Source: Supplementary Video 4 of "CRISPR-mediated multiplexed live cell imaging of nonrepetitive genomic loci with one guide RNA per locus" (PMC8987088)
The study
The authors develop Casilio imaging, in which dCas9 and a guide RNA carrying many PUF-binding sites recruit fluorescent proteins to a chosen genomic site, and use it to follow pairs of sites in live human cells with or without the cohesin subunit RAD21.

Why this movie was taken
It is the untreated (no auxin, RAD21 present) condition for a chromatin interaction between two H3K27ac-enriched super-enhancers, chosen from published Hi-C. Cells are HCT116/RAD21-mAID (RAD21 carries an auxin-inducible degron). Green (Clover) marks one locus, red (iRFP670) the other. Top, left to right: green, red, merge (scale bar 5 µm), then enlargements of the blue- and orange-boxed pairs (scale bars 1 µm) with the distance printed. Bottom: green-red distance (µm) against time (min), line colours matching the boxes. Images are maximum projections of confocal z-series; distances are 3D. The clock runs 0 to 10 min over 26 frames, about 24 s apart.

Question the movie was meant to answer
How far apart are the two loci of each pair, and does this change over time?

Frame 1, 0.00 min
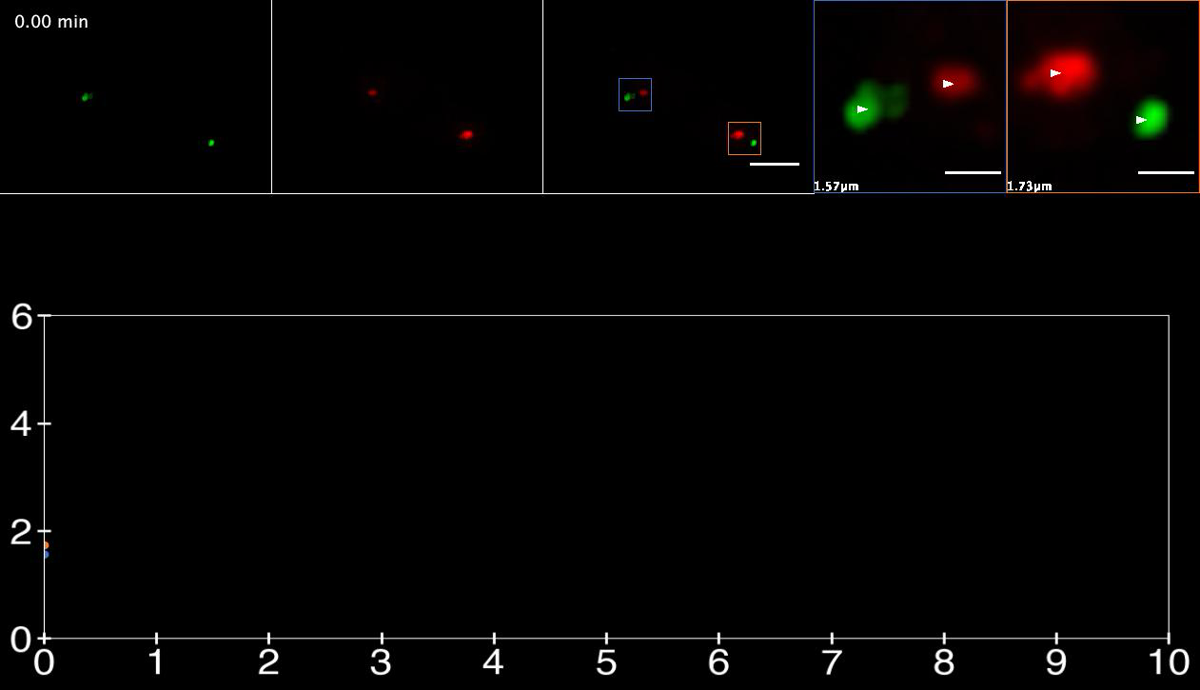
These human HCT116 cells carry two H3K27ac-rich super-enhancers, each bound by dCas9 with a guide RNA whose PUF-binding sites gather many fluorescent proteins: Clover at one locus, iRFP670 at the other. Super-enhancers are dense clusters of active regulatory DNA, and distant ones can meet through shared transcription factors and coactivators. Cohesin, whose kleisin subunit is RAD21, extrudes chromatin loops. In published Hi-C from RAD21-degron HCT116 cells, losing cohesin strengthened contacts between super-enhancers, as it also did in HeLa but not in mouse embryonic stem cells (PMC6988126), suggesting that in HCT116 extrusion normally pulls such associations apart. The authors accordingly call this contact a RAD21-independent loop. Hi-C averages over many cells, so it cannot say whether one pair stays together, meets briefly or rarely touches. Here no auxin is given and RAD21 is present, so this is the cohesin-intact baseline.

At time zero neither pair is in contact: the loci lie 1.57 and 1.73 µm apart in 3D, with a clear gap between the foci in each pair. The pairs are about 12 µm from each other. They may be the two homologous copies in one long nucleus or lie in neighbouring nuclei, since no nuclear boundary is visible. In the first pair, Clover has a dimmer second lobe, possibly a replicated sister chromatid or off-target probe. One time point cannot show whether the separation is stable.

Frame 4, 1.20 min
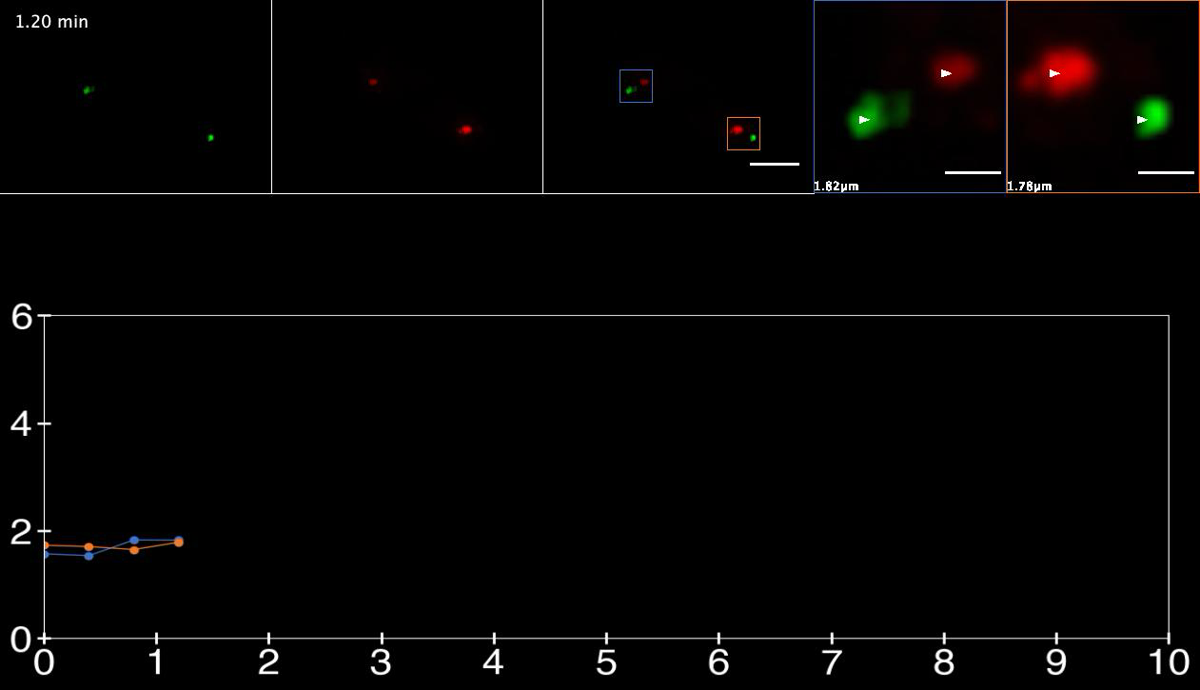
Both super-enhancer pairs stay apart with RAD21 present, and their separation fluctuates without any move toward contact. The first pair goes from 1.53 to 1.82 µm within one 24 s step and then holds, while the second stays between 1.65 and 1.78 µm. Changes of 0.1 to 0.3 µm are what thermally driven, constrained motion of the chromatin fibre usually produces over tens of seconds. The smallest are near the 0.07 to 0.1 µm uncertainty reported for similar two-locus tracking in HCT116 (PMC12695666), but the first pair's step also appears in the projection, so depth error is unlikely to explain it. A single step still need not mean that a tether was released or that cohesin acted.

All four loci shift the same way, by about 0.5 µm in the second pair and 0.7 to 1.1 µm in the first, so a nucleus or the stage probably moved; neither would change the true 3D distance within a pair. Within the first pair the iRFP670 locus travels farther than Clover, turning the pair's axis by about 13°, while the second pair shows no net turn. The first pair's chromatin therefore probably reorients locally, or its nucleus rotates on its own. The dimmer Clover lobe stays beside its focus in every frame, so it is not momentary noise, but this does not separate a sister chromatid from off-target binding.

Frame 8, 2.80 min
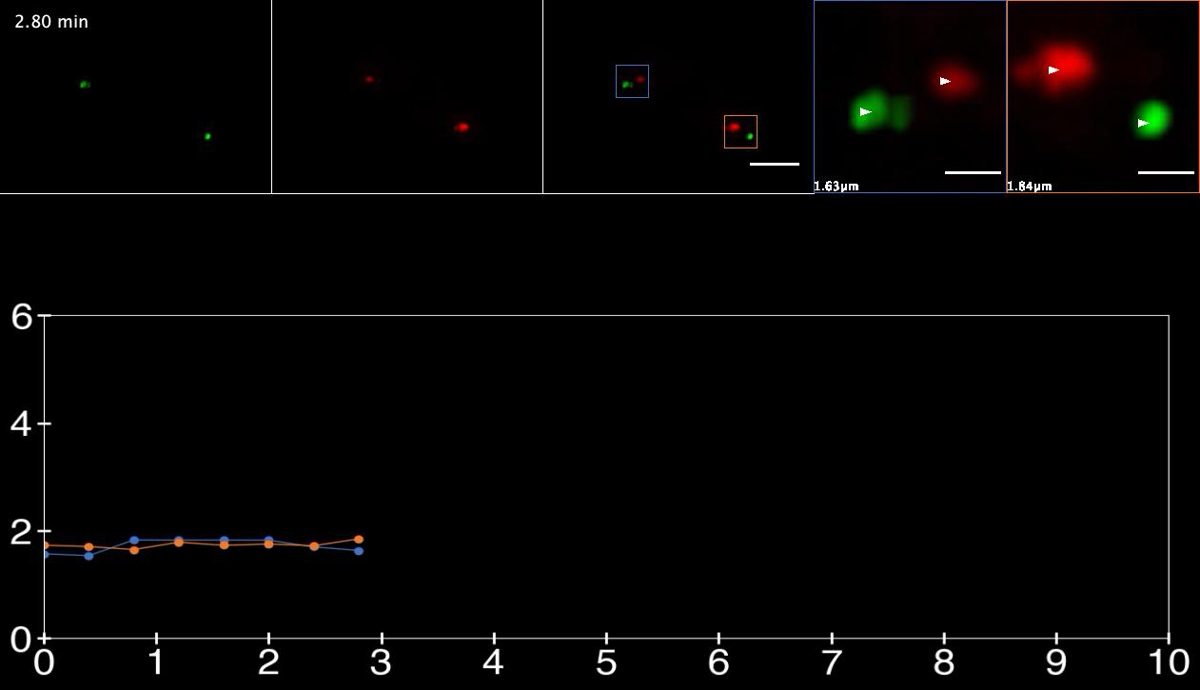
Both super-enhancer pairs remain apart with RAD21 present, and the first pair's earlier widening now reverses. It holds at 1.82 µm until 2.00 min, then closes to 1.70 and 1.63 µm, close to where it began. This weakens the idea that the earlier step marked a lasting tether release; the loci more probably wander within a confined volume, as linked chromatin does. The closing is also visible in the projection, so depth error alone is unlikely to explain it.

The second pair stays at 1.72 to 1.78 µm, then reaches 1.84 µm as the first pair closes. These opposite changes suggest locally independent motion rather than uniform nuclear swelling or shrinkage, although each change is small enough to include measurement error. All the foci continue to drift together.

In the second pair, the iRFP670 focus also carries a dim shoulder throughout. Replicated sister chromatids could explain this and the Clover lobe, but so could off-target binding.

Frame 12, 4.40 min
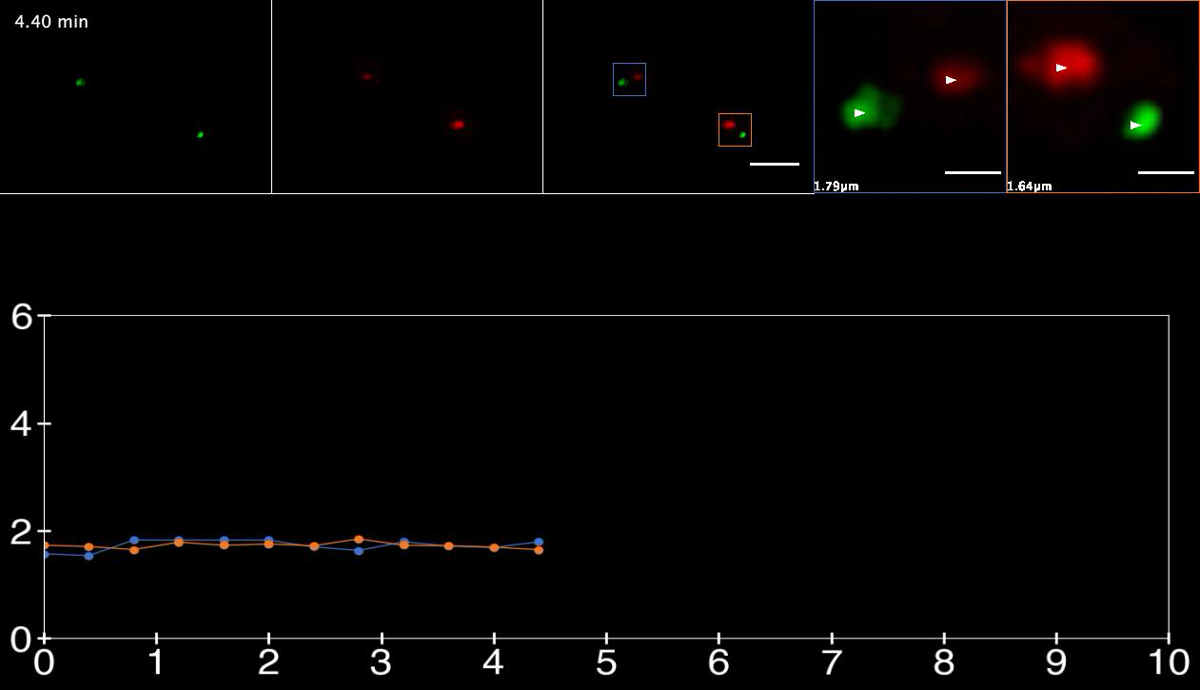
Both super-enhancer pairs keep wandering around a steady separation, still without contact. The first pair jumps back from 1.63 to 1.79 µm in one step, eases to 1.68 and returns to 1.79, so it has now widened and narrowed twice within the same range. That repeated return fits chromatin held in a confined volume better than one-way motion such as progressive loop extrusion between the loci, though brief or balanced extrusion could go unnoticed.

The second pair's 1.84 µm peak lasts only one frame. The pair then narrows to 1.73, 1.72, 1.69 and 1.64 µm, but these small steps end near its earlier minimum, so they are not yet evidence of an approach. Both pairs narrow between 3.20 and 4.00 min and then diverge, so their motions are neither consistently opposite nor shared, which is compatible with independent fluctuation plus measurement error.

At 4.40 min the first pair's dim Clover lobe blends more into its main focus; one frame cannot show whether they moved together.

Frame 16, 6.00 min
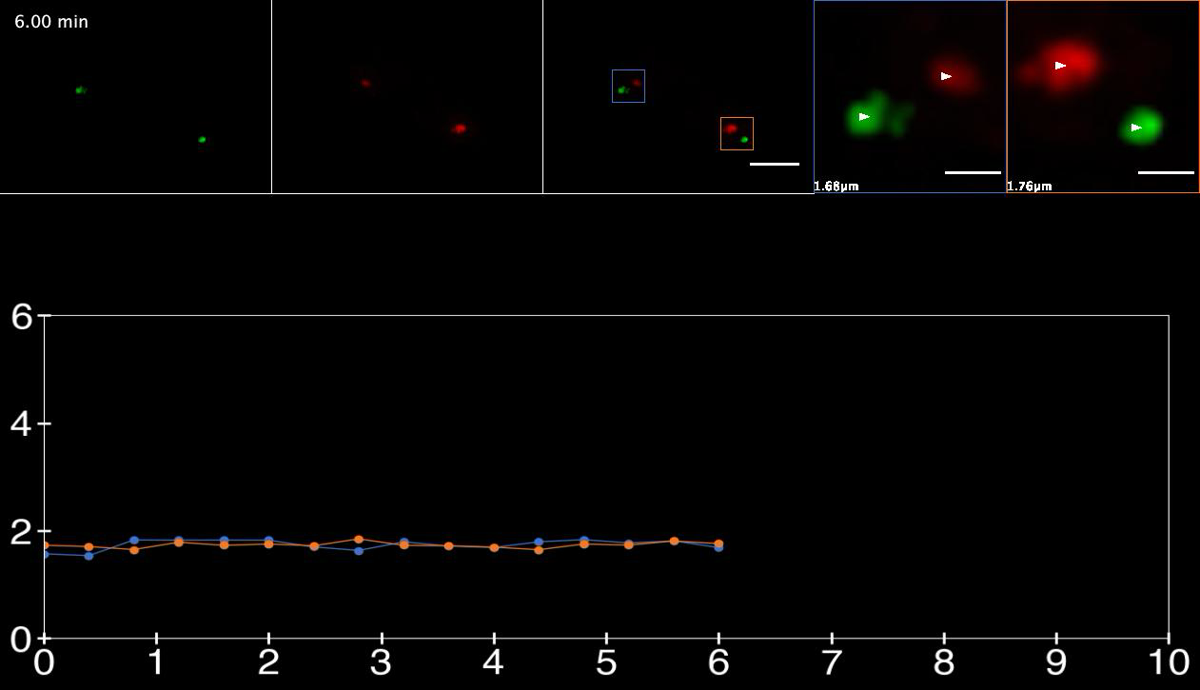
Both super-enhancer pairs continue to jitter without meeting. The second pair's run of narrowing steps turns around, from 1.64 back to 1.75 µm in one step and then between 1.73 and 1.81 µm, so it was not the start of an approach. The first pair stays at 1.77 to 1.83 µm, then drops to 1.68 µm in the last step, a distance it has visited before.

Six minutes in, each pair has varied by only 0.2 to 0.3 µm around a separation of about 1.7 µm. Each locus therefore probably explores only a small neighbourhood on this timescale, held back by its own fibre and crowded surroundings. Contact would need a slower, larger rearrangement, so its absence here does not rule out rare meetings.

The first pair's dim Clover lobe, blended at 4.40 min, becomes distinct again and is nearly detached at 6.00 min. The blending was temporary, as expected if two nearby labelled sites shift relative to each other, though the lobe's weak signal could also alter its outline.

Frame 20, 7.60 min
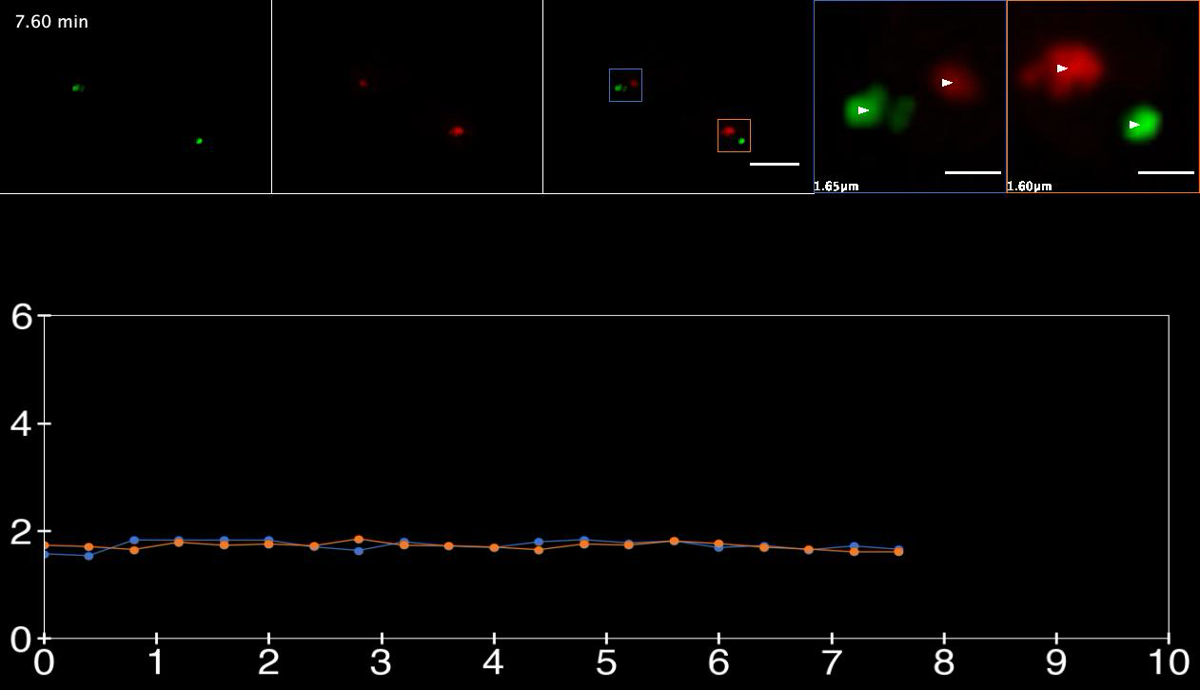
The second super-enhancer pair draws slowly together, but it is still far from contact. Its distance falls from 1.76 to 1.69, 1.66 and 1.60 µm, then holds at 1.60, its lowest value yet. Because the foci also close in projection, depth error is unlikely to explain all of this. The total is still only about 0.16 µm, just past the earlier 1.64 µm minimum, so confined wandering remains the simplest explanation; cohesin reeling in chromatin could also shorten the distance, but the trace cannot distinguish them.

The first pair alternates between 1.64 and 1.72 µm with no trend, so the approach is local to one pair. Its loci nevertheless slip past each other sideways by roughly 0.2 µm, turning the pair's axis by about 8°. The second pair's axis shows no matching turn, so rotation of one shared nucleus would not account for it. Chromatin is therefore moving more than the distance alone reveals.

The first pair's dim Clover lobe remains distinct from its focus in every frame and is most clearly separated at 7.60 min, so the two labelled sites stay apart for longer than in their earlier brief separations and mergers.

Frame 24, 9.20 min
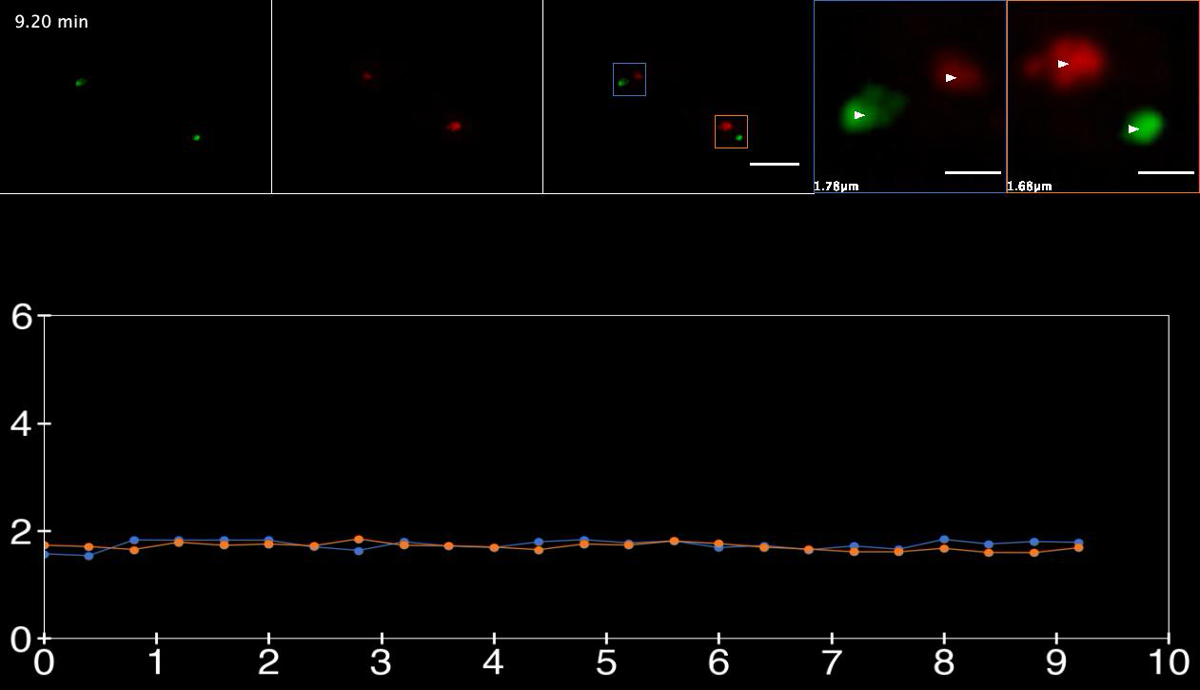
The second super-enhancer pair's approach stalls: its distance goes 1.67, 1.59, 1.59 and 1.68 µm, swinging by about 0.1 µm instead of continuing down. Steady reeling in by cohesin should have kept shortening it, so confined wandering is now the better explanation, though extrusion that paused or slipped could look similar.

The first pair springs from 1.65 to 1.83 µm in one step, then holds at 1.75 to 1.79 µm. Its loci also move apart in projection, so this is not just depth error, and the pair simply returns to a separation it held before. One pair widening while the other stays near its minimum again points to local chromatin motion.

The first pair's dim Clover lobe merges back toward its focus. It lies on the side facing iRFP670, so if it is a sister chromatid, that copy sits nearer its partner than the measured distance implies, yet still without touching it.

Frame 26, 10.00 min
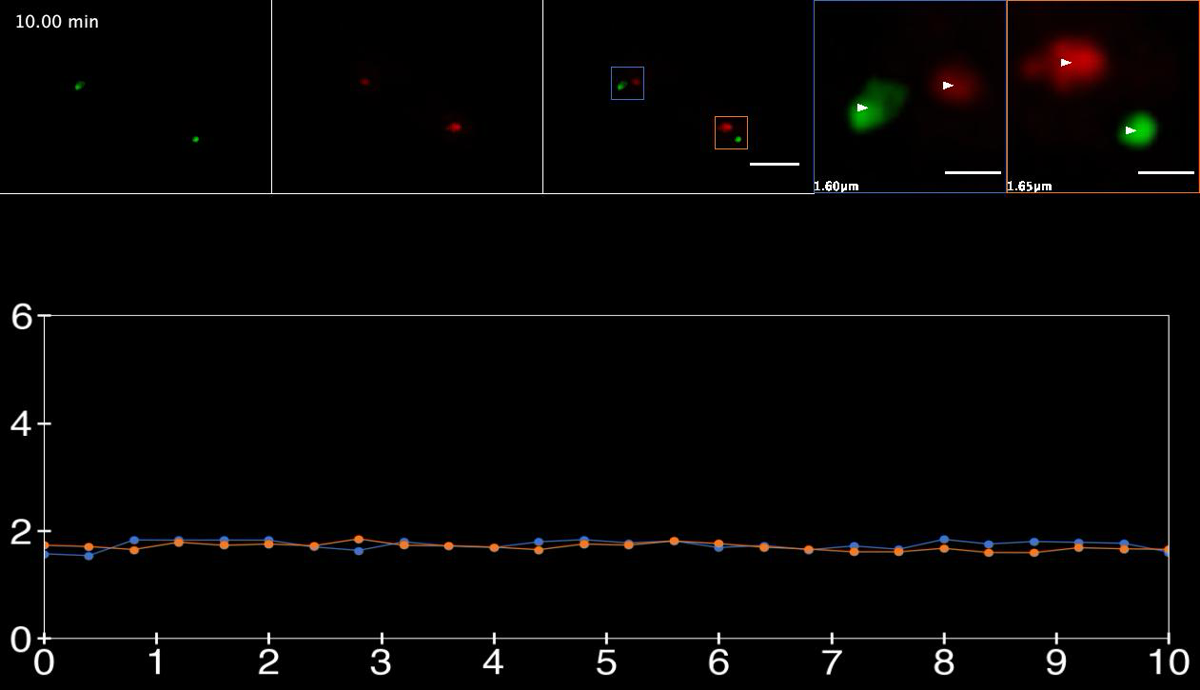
The two super-enhancers finish the ten minutes without meeting in either pair. The first pair holds at 1.76 µm, then closes to 1.60 µm in the final step, while the second barely changes, from 1.68 to 1.65 µm. The first pair's foci also close in projection, the iRFP670 locus shifting more than Clover, so chromatin probably moved locally. Both axes turn slightly in the same sense, so the nucleus may have rotated a little, but rotation alone cannot shorten a 3D distance.

The first pair ends almost where it began and the second slightly closer, each having stayed within roughly 1.5 to 1.85 µm. With RAD21 present, these loci therefore jitter around a stable separation, most simply explained by confined chromatin motion. Whether cohesin maintains that separation cannot be judged here: that needs RAD21-depleted cells, and two pairs over ten minutes could miss rare or slow encounters.

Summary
Two active super-enhancers are each marked by dCas9-guide complexes, Clover at one locus and iRFP670 at the other, in untreated HCT116 cells that retain RAD21. Chromatin fibres jostle thermally but are tethered and crowded, so a locus usually explores only a small neighbourhood within minutes. Both pairs start apart, at 1.57 and 1.73 µm. The first widens to 1.82 µm by 0.80 min, returns to 1.63 µm at 2.80 min, then repeatedly widens and narrows, including a jump to 1.83 µm at 8.00 min, and ends at 1.60 µm. The second peaks at 1.84 µm at 2.80 min, dips and recovers to 1.81 µm at 5.60 min, shortens to 1.60 µm by 7.20 min, then stalls and ends at 1.65 µm. Neither pair meets. The reversals fit confined wandering better than steady reeling in by cohesin, although localization error contributes and cohesin activity itself is not visible.

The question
The loci lie about 1.7 µm apart in both pairs, and their distance fluctuates by about 0.3 µm without contact or escape. The first pair spans 1.53 to 1.83 µm and shows no net trend. The second spans 1.59 to 1.84 µm and averages about 0.1 µm shorter from 6.40 min onward, which may be slow wandering. The two pairs' distances do not vary together. The movie answers clearly for these two pairs over ten minutes: the printed distances at 0.00, 2.80, 7.60 and 10.00 min and the completed traces show it. It answers only partly for the interaction in general, because rare or slower encounters could be missed. It cannot by itself show cohesin's role, but in the companion recording of auxin-treated cells (Supplementary Video 5) three pairs stay within 0.09 to 0.55 µm for five minutes. That contrast fits published Hi-C in which cohesin loss strengthens super-enhancer contacts in HCT116 (PMC6988126), though a few pairs in two recordings cannot establish the effect.

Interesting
First, the first pair's Clover focus has a dim lobe that merges (4.40 to 4.80 min), stays distinct (6.00 to 8.40 min) and merges again by 10.00 min. It could be a sister chromatid moving against its twin, or off-target binding; confidence is low. Imaging with an S-phase marker and a second, independent guide would test this.

Second, the second pair's projected axis turns gradually by about 17° over the movie, while the first swings the opposite way by about 13° within 1.20 min, wavers, and returns after 6.00 min. Chromatin probably reorients locally while distance stays nearly constant; I am moderately sure. Tracking 3D vectors against other nuclear landmarks would separate this from nuclear rotation.

Third, the pairs end about 0.4 µm closer to each other in projection, in both labels, more than either pair's own net change. Their spacing wavers between about 11.6 and 12.0 µm until 7.60 min, and the lasting approach comes after that. A shared nucleus may deform or tilt, or the pairs may occupy separate cells; confidence is low. A nuclear envelope marker with 3D tracking would decide.

